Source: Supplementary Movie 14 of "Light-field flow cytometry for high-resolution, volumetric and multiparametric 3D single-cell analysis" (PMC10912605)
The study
The authors build an imaging flow cytometer that records light-field images of cells flowing through a microfluidic chip, from which 3D volumes can be computed.

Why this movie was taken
Ai14 reporter mice were injected intravenously with lipid nanoparticles carrying Cre mRNA (0.25 mg/kg); cells were isolated three days later. If functional Cre is made, the cell expresses tdTomato. Red frames show the tdTomato channel (599 nm); cyan frames show the membrane channel (680 nm; methods give anti-CD31 for liver and lung, anti-CD45 for spleen). The two colours are shown in separate frames. Three panels, left to right: liver, spleen, lung. These are light-field images, not reconstructions: a microlens array forms three elemental images on the camera, so one cell can appear as three spots in a panel. Printed clock runs 0.000 to 0.115 s; acquisition is 200 frames per second (5 ms apart). Scale bar 10 µm. Flow direction is not stated.

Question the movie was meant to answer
In cells from each organ, what signal is seen in the tdTomato and membrane channels as they flow past?

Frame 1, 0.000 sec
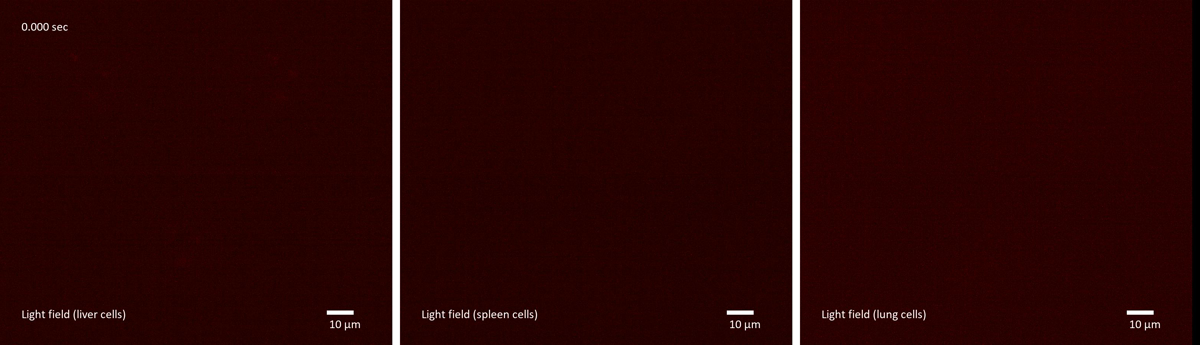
These are single cells from the liver, spleen and lung of Ai14 mice, each carrying a tdTomato gene silenced by a loxP-flanked stop cassette. After intravenous injection, lipid nanoparticles are taken up by endocytosis, and a fraction of their Cre mRNA must escape the endosome to be translated. Cre then enters the nucleus and excises the stop, so the cell makes tdTomato permanently. The reporter therefore records completed functional delivery, not particle uptake alone, and three days gave the protein time to accumulate. In other work, such particles often favour the liver, where adsorbed apolipoprotein E and fenestrated sinusoids promote uptake [PMC11919328]. The membrane channel adds identity: anti-CD31 mainly marks endothelium in liver and lung, and anti-CD45 marks leukocytes in spleen. The movie asks which signals each organ's cells carry as they flow past; at this speed, any change reflects cells arriving and leaving, not gene expression switching on.

At present no clearly tdTomato-positive cell is in view from any organ. The liver sample carries at least three small, very dim particles, each a few micrometres across and repeated in all three views, so they are real objects rather than noise. They are too small for whole cells, and fit autofluorescent debris or fragments of recombined cells. Because unrecombined cells would be dark in this channel, the frame cannot distinguish a reporter-negative cell from an empty stream.

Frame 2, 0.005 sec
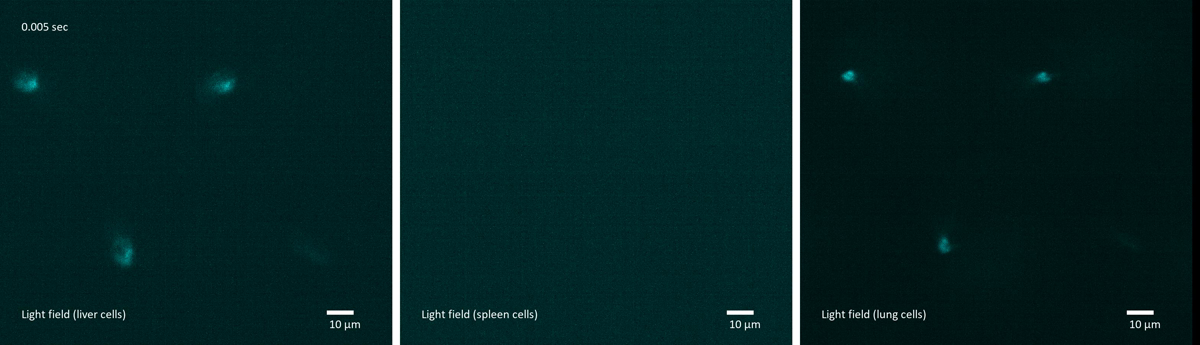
A CD31-bearing cell from the liver and another from the lung are now passing through, most likely endothelial cells freed from vessel walls. Each appears as three matching spots, so this is one cell per organ; the faint fourth smear, similarly placed in both, is probably optical rather than another cell.

The liver cell's label is broad and patchy, with a dimmer interior in one view, as expected for an antibody bound to the surface. The lung cell is more compact, roughly half as wide. It could be a small, rounded endothelial cell or a fragment, and since CD31 also occurs on platelets and some leukocytes, identity stays provisional. No CD45-positive spleen cell is visible; because spleen is rich in leukocytes, this is probably a gap in the stream.

CD31 says nothing about Cre delivery. The earlier dark tdTomato frame was taken 5 ms before, so it cannot show that these cells are unrecombined.

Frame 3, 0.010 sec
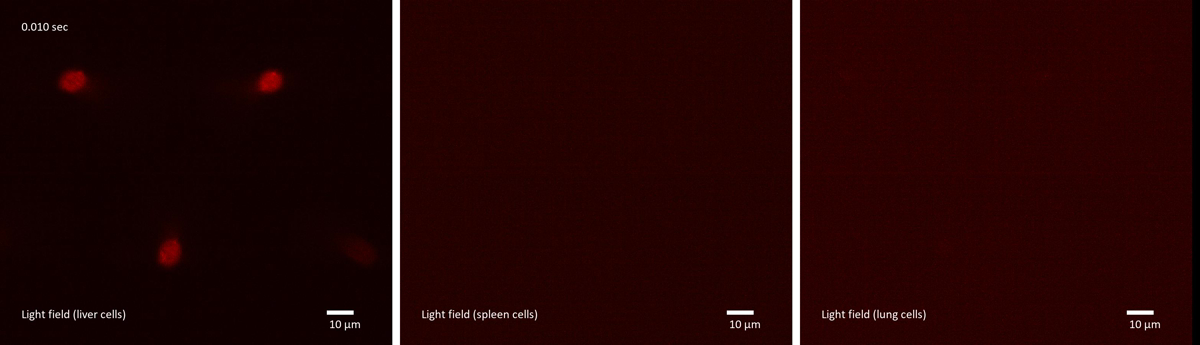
A liver cell that completed Cre delivery is now in view: the mRNA reached its cytosol and was translated, and Cre excised the stop. Its tdTomato fills a compact oval about 9 µm long, as expected for a soluble protein in the cell interior, with mild mottling perhaps from nucleus or organelles excluding it.

This is probably the CD31-bearing liver cell from 5 ms ago. All its views, including the dim fourth, have shifted together by about 17 µm, or roughly 3.5 mm/s if it is the same cell. If so, a likely endothelial cell was transfected, although tdTomato's long emission tail could contribute to the membrane signal.

The lung sample shows no convincing tdTomato. Its barely visible traces lie where the CD31 spots were, without the liver cell's shift, so they may be video carry-over. The lung cell may be unrecombined or may have left the field. The spleen sample still shows no cell, so its reporter status remains unknown.

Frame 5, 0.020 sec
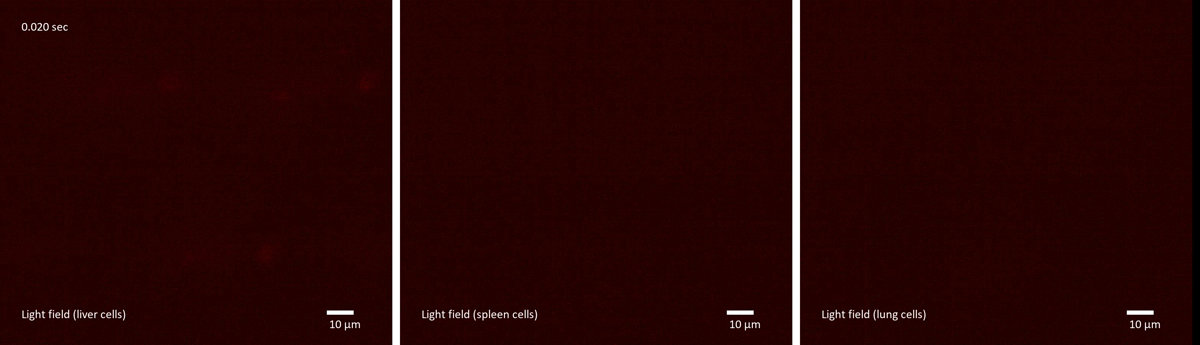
The recombined liver cell is probably being carried out of the detection zone, not losing tdTomato. Midway through the interval its CD31 appeared about 18 µm further along, and the faint tdTomato spots now lie another 19 µm on, in all three views and at an unchanged view spacing. That steady pace near 3.6 mm/s at one depth strengthens the case for one cell. Its tdTomato falls more than tenfold relative to background, and since a stable protein cannot be degraded in 10 ms, the loss probably reflects weaker excitation there or photobleaching; a dimmer second cell is less likely.

The CD31 formed a broken ring, heavier on one side, around a dim interior, whereas tdTomato had filled the cell at the same depth. Spillover alone should reproduce the filled pattern, so a surface antibody is now better supported, and with it a transfected endothelial cell. Weaker traces behind the cell partly overlie its CD31 position of 5 ms before, so much of that signal is carry-over from the previous image; at most a small fragment may follow.

Neither spleen nor lung shows a distinct tdTomato-positive cell. The lung's diffuse membrane haze stays in the place it occupied 10 ms ago, which a cell in flow could not do, so it is background. Neither organ's delivery can yet be judged.

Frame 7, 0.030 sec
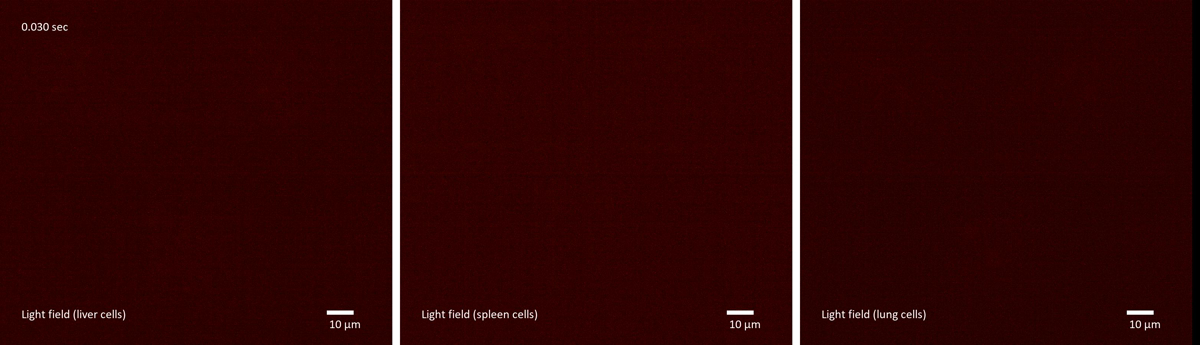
A CD45-bearing leukocyte from the spleen has now passed through, about 8 µm across, a size typical of lymphocytes. Its weak, fairly even label gives little sign of a rim, perhaps because of low antibody binding or because the whole surface is projected together. Five milliseconds later a barely detectable tdTomato-channel trace lies about 20 µm further on in all three views, a step that matches the liver cell's speed, so it is probably the same leukocyte. The trace is less than a tenth above background, whereas the transfected liver cell stood several-fold above it. Autofluorescence or antibody spillover would explain this as well as a trace of reporter, so the leukocyte is neither a convincing positive nor a clean negative.

A lung cell about 6 µm across carried brighter CD31, with a ring and a dense patch on one side in one view. Endothelial CD31 concentrates at junctions, so the patch may be a remnant of one. Smaller CD31-positive bodies nearby could be platelets or fragments. The lung's faint tdTomato-channel traces mostly overlie the earlier CD31 positions, which fits image carry-over rather than recombination; one further dim speck has no CD31 counterpart and is probably debris.

The liver's transfected cell is gone from both channels, which fits departure from the detection zone.

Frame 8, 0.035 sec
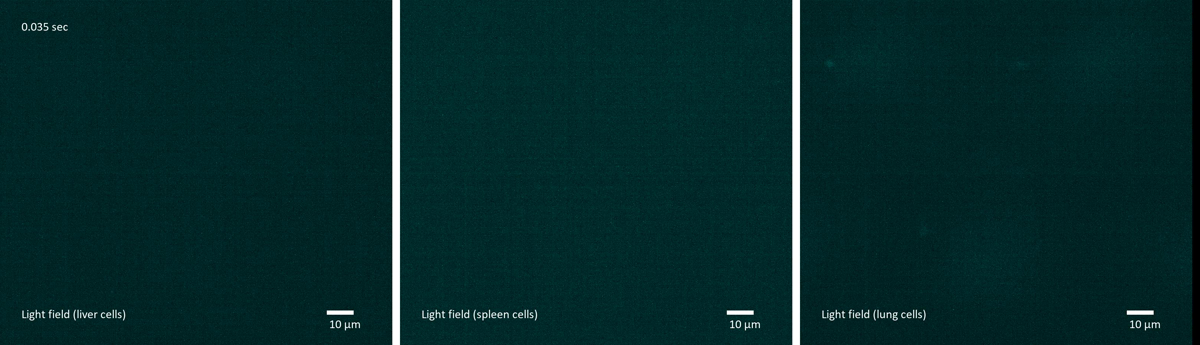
The lung suspension still carries CD31-bearing material, now probably a platelet or a shed piece of endothelial membrane rather than a whole cell. One faint body, about 3-4 µm across, appears as a matching spot in all three views, too small for an intact nucleated cell. This matters for delivery: a platelet has no nucleus in which Cre could excise the stop, and a fragment could hold tdTomato only if its parent cell had made it, so neither should be counted as an unrecombined cell. The broader, weak haze has not moved since the earlier membrane images, so it is background rather than a dim cell at another depth.

The spleen's CD45-positive leukocyte is gone 10 ms after it was seen. At nearly 4 mm/s it would have travelled about 40 µm, enough to leave the detection zone as the liver cell did. The liver stream remains empty in the membrane channel, a gap between cells.

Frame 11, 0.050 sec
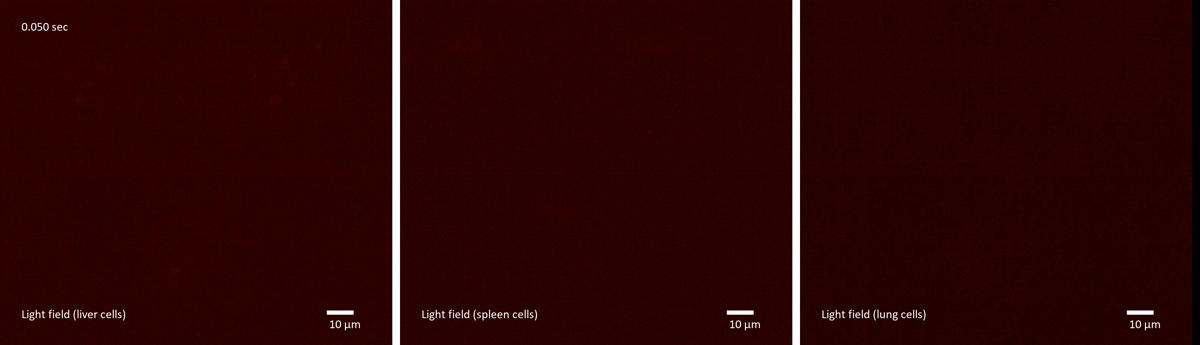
The liver stream is delivering a new weak tdTomato-channel particle, visible as small matching spots in all three views. At roughly 3-4 µm it is much smaller and dimmer than the earlier transfected cell, and far too small for an intact hepatocyte. It is probably a piece of a recombined cell or the brightest part of a dim one. Autofluorescent debris, such as lipofuscin, could look the same, so it is weak evidence for Cre delivery. No CD31 was seen in the liver 5 ms before, but the particle may not yet have arrived, so its identity is open.

Two small CD31-bearing bodies passed through the lung stream, their slightly different view spacings suggesting different depths. Again they fit platelets or endothelial fragments, and no tdTomato appears 5 ms later, which says little about the lung's nucleated cells.

The spleen delivers a broad, very weak tdTomato-channel object. It recurs as a diffuse patch in all three views, so it is probably a cell rather than background. Its signal is only about a tenth above background, so a low reporter level, or the autofluorescence common in splenic macrophages, could produce it. No CD45 was seen just before, when it may still have been upstream, so spleen delivery remains unproven.

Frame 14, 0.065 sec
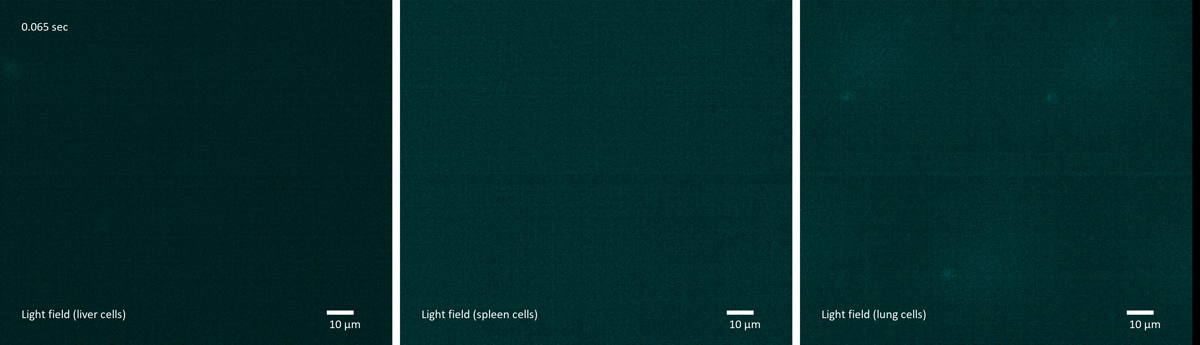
Spleen and lung each delivered a marker-bearing candidate cell, and the spleen's had a weak tdTomato-channel signal beforehand. The CD45 patch, about 12-15 µm wide and lumpy, lies roughly 22 µm beyond the diffuse tdTomato-channel patch of 5 ms earlier in all three views, a step near 4.5 mm/s, so both are probably one object: a defocused leukocyte, a larger myeloid cell or a touching pair. Its tdTomato-channel signal was barely above background and could be autofluorescence or a low reporter level, so it is a doubtful positive. By 0.060 s no displaced signal remains, as expected if it had left.

The lung body is irregular and about 8 µm across, with bright, patchy CD31. This fits an endothelial cell pulling in after losing its attachments, though aggregated platelets are possible. Only carry-over at its former position appears in the tdTomato channel 5 ms later, so it is a provisional negative, unless its reporter was too weak or it had left detection.

By 0.065 s both are gone. The lung's next small CD31-bearing body, about 3-4 µm, has wider view spacing, so it is another particle at a different depth, perhaps a platelet or fragment; the haze around it is the same stationary background as before. A very faint CD31-bearing body appears in the liver. The liver's earlier tdTomato-channel particle gained no CD31 support 5 ms later, leaving debris or a non-endothelial source possible.

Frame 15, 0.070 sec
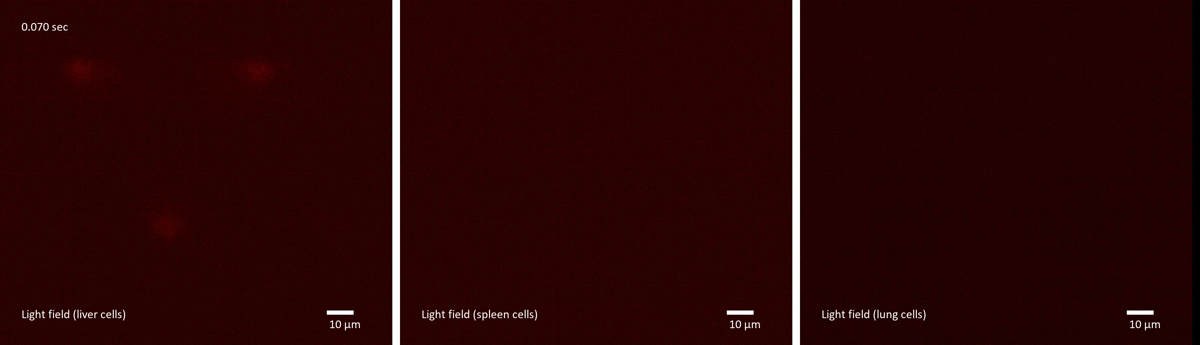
The liver stream now carries a second candidate transfected cell, probably the body that was barely visible in the CD31 channel at 0.065 s. All three faint membrane traces line up with the tdTomato spots after a common shift of about 24 µm, close to 5 mm/s. The first cell moved at about 3.6 mm/s, and such differences are expected in laminar flow, where speed depends on distance from the walls.

Its tdTomato forms a soft core about 8 µm across with a wider haze, so this is more likely a defocused cell than a fragment. It seems too small for a typical hepatocyte and suggests a non-parenchymal cell. Its weak membrane signal may mean little CD31, as in a Kupffer cell or a low-CD31 sinusoidal endothelial cell, but poor excitation near the zone's edge or tdTomato spillover could also explain it.

No spleen or lung cell shows tdTomato; the lung's small CD31-bearing bodies have no counterpart here, leaving its delivery unresolved.

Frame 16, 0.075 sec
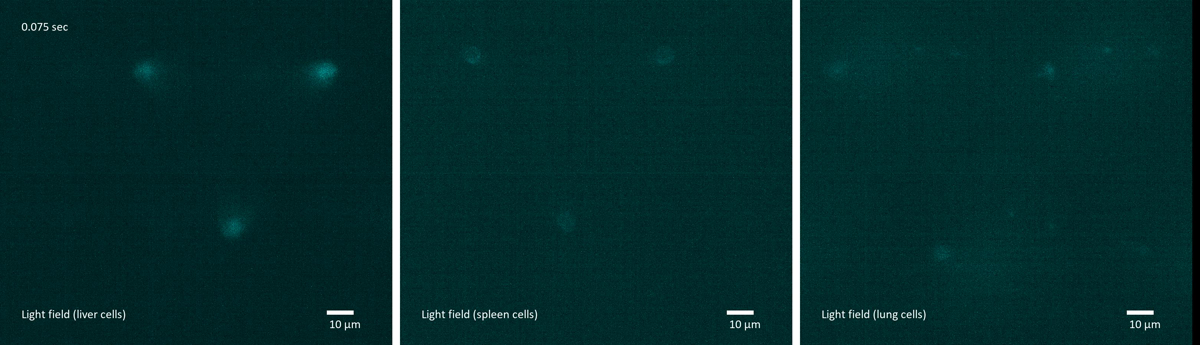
The second liver candidate now shows clear CD31, making it probably another transfected endothelial cell. Its three membrane views lie about 25 µm beyond the tdTomato spots, repeating the previous step near 5 mm/s at the same view spacing, so the same cell appears in both channels. The faint CD31 seen 10 ms ago is therefore better explained by poor excitation near the zone's edge than by little CD31. Its compact core, brighter on one side, lacks the first cell's clear dim interior, so tdTomato spillover may still contribute.

The spleen delivers a leukocyte about 6-7 µm across, probably a lymphocyte. Its CD45 forms a thin rim around a dim interior, as expected for surface protein. The preceding tdTomato frame may have caught it too far upstream to judge recombination.

The lung carries a CD31-bearing body roughly 4-5 µm across and at least two smaller ones, with view spacings suggesting different depths. They again fit fragments or platelets; the broad haze is the stationary background, not defocused cells in flow. None had visible tdTomato 5 ms earlier, which does not settle delivery.

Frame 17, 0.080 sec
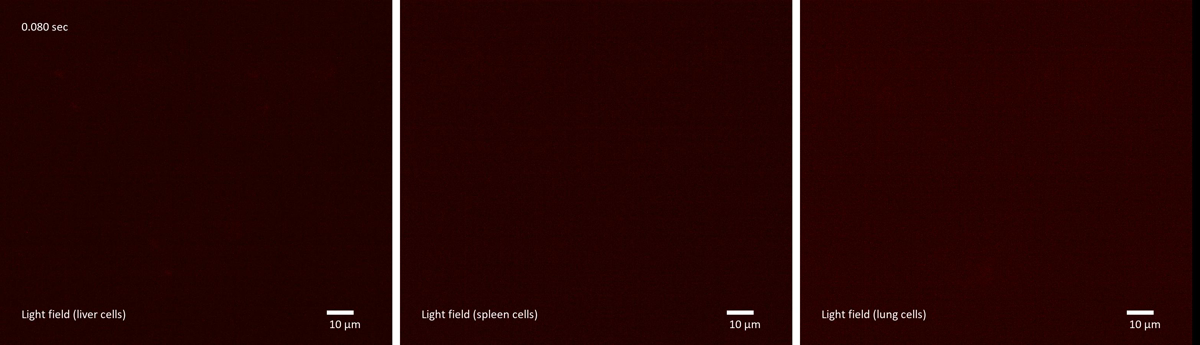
The second transfected liver cell has probably been carried out of the detection zone: only a faint carry-over at its former CD31 position remains, and tdTomato cannot be lost in 5 ms. One more step near 5 mm/s would put it about 75 µm from where it was first glimpsed, farther than the first cell was followed. What the liver stream carries now is two barely detectable specks, each only a few micrometres across and repeated in all three views. Their view spacing is wider than the departed cell's, so they are probably separate fragments or autofluorescent debris, and poor evidence of delivery.

The spleen's CD45-rimmed leukocyte shows no convincing tdTomato now, and showed none 5 ms before its membrane image. With no clear signal on either side, it is a somewhat better candidate for a cell in which Cre never acted, though weak reporter or fast transit remains possible. The lung's CD31-bearing bodies also lack a displaced counterpart; one dim speck, at the limit of detection, matches none of them and is probably debris.

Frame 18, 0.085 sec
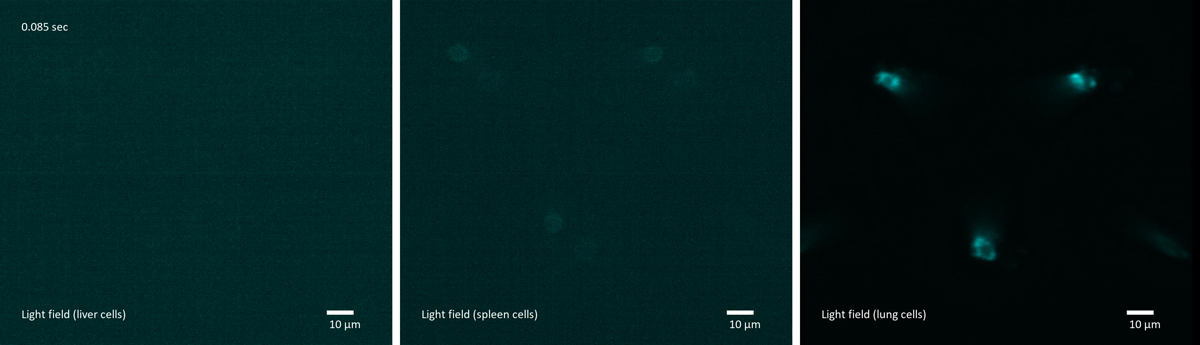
The lung stream now carries a strongly CD31-bearing cell, roughly 10 by 7 µm and probably a detached endothelial cell. In all three views its label forms an uneven, angular rim around a dimmer interior, as expected for surface antibody. The dense patches may be clustered CD31 from former junctions, or folds in a retracting membrane. Haze lies on the inward side of every view, as it did for the bright liver cell in both channels, so it and the smears at the edges are optical rather than an adhering fragment or a tail drawn out by flow.

The spleen delivers an 8 µm leukocyte with a weak CD45 rim, led by a fainter one about 16 µm ahead. Their view spacings nearly match, so they lie at similar depths; the second may carry less CD45 or be less well excited.

The liver's specks have no CD31 counterpart, which favours debris, though they may have left. The tdTomato frame 5 ms ago cannot judge these new arrivals, which may have been upstream.

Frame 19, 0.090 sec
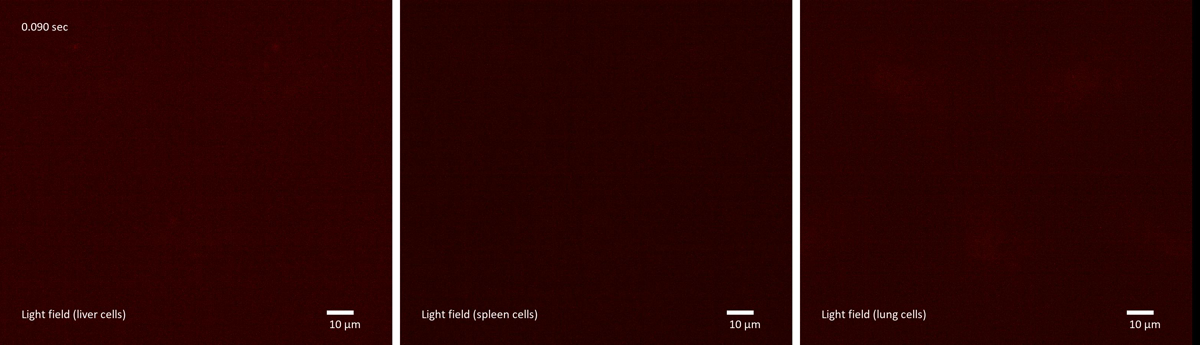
The lung's strongly CD31-bearing cell is now one of the better candidates for an endothelial cell that never recombined: either too little Cre mRNA reached its cytosol, or the protein made did not excise the stop. No compact tdTomato body, of the kind both transfected liver cells showed, appears 5 ms later. Instead, very weak haze lies over the cell's former CD31 views and even over their optical edge smears. A cell carried at the liver cells' speeds should have moved about 18-24 µm, so this is carry-over from the previous image, as earlier bright membrane images left, rather than cytosolic reporter. A cell that left before this exposure cannot be excluded.

The brighter of the spleen's two CD45-bearing leukocytes is not cleanly negative. A barely detectable tdTomato-channel trace lies about 16 µm beyond its former position in all three views, a step near 3.3 mm/s, so it is probably the same cell. At about a tenth above background, this could be autofluorescence or spillover as easily as a trace of reporter. Its fainter neighbour shows no convincing signal.

The liver stream carries a new, barely detectable speck about 2-3 µm across, clearest in two matching views. It is too small for a whole cell and had no CD31 counterpart just before, so autofluorescent debris or a shed fragment is likelier than another transfected cell.

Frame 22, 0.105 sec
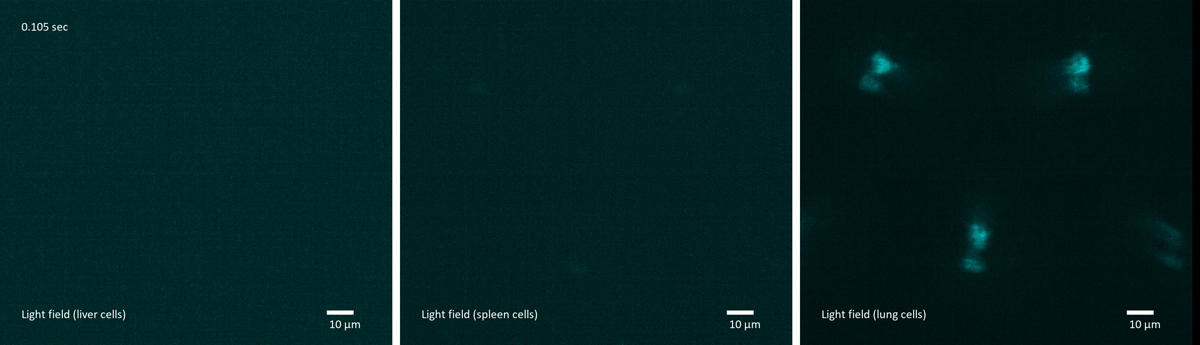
The lung stream is now carrying what is probably an incompletely dissociated pair of CD31-bearing endothelial cells, or one cell with an attached fragment. The brighter, lumpy body is about 8-10 µm across and its dimmer partner about 5-7 µm. They recur together in all three views, but the dimmer one has wider view spacing, so they sit at different depths. Residual junctions could hold them together, though chance overlap is possible. No tdTomato appeared 5 ms earlier, when the pair may still have been upstream, so its recombination is unknown. A small CD31-bearing body, probably a platelet or fragment, had gone by at 0.095 s.

The lung's earlier faint tdTomato-channel haze was gone by 0.100 s, as expected for carry-over and not for a stationary dim reporter cell.

The spleen showed two weak CD45-bearing leukocytes at 0.095 s. One lies another 17 µm along the path of the brighter leukocyte seen 10 ms before, at the same view spacing, so it is probably that cell leaving the zone and dimming as excitation weakens; the other is a new arrival. Neither shows convincing tdTomato 5 ms later. A fainter leukocyte with wider view spacing follows, also at another depth. The liver showed no CD31-bearing cell, so its last tdTomato-channel speck gained no endothelial support.

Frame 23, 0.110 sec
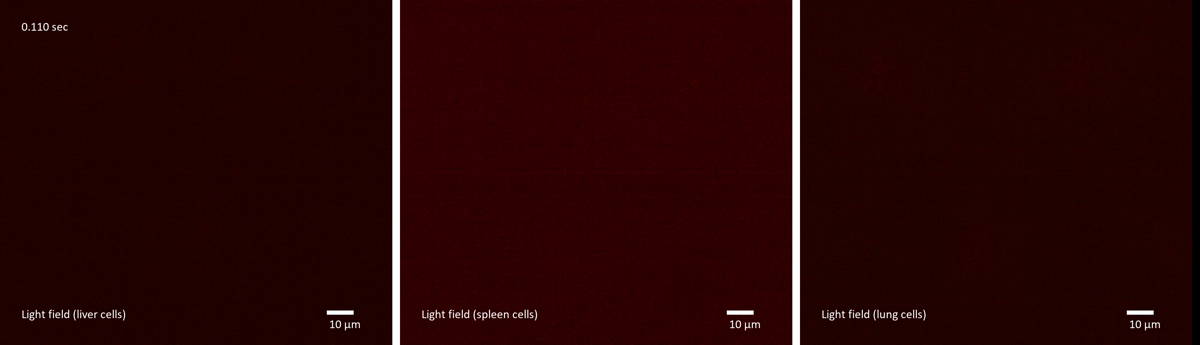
The lung's CD31-bearing pair has no convincing tdTomato 5 ms after it was seen, so both bodies join the provisional negatives: probably either too little Cre was made or the stop cassette was never excised. The barely visible lung haze lies over all three former CD31 views without the 18-24 µm shift seen for the liver cells, so it again fits video carry-over better than cytosolic reporter. With tdTomato also absent 5 ms before the CD31 image, the case is somewhat stronger, although a fast cell could have been outside the zone both times.

The spleen's very faint CD45-bearing leukocyte likewise has no reporter counterpart; the slightly raised, uniform signal there is background, not cells. The liver stream is empty in this channel too. Convincing Cre delivery so far still rests on two liver cells, far too few to rank the organs.

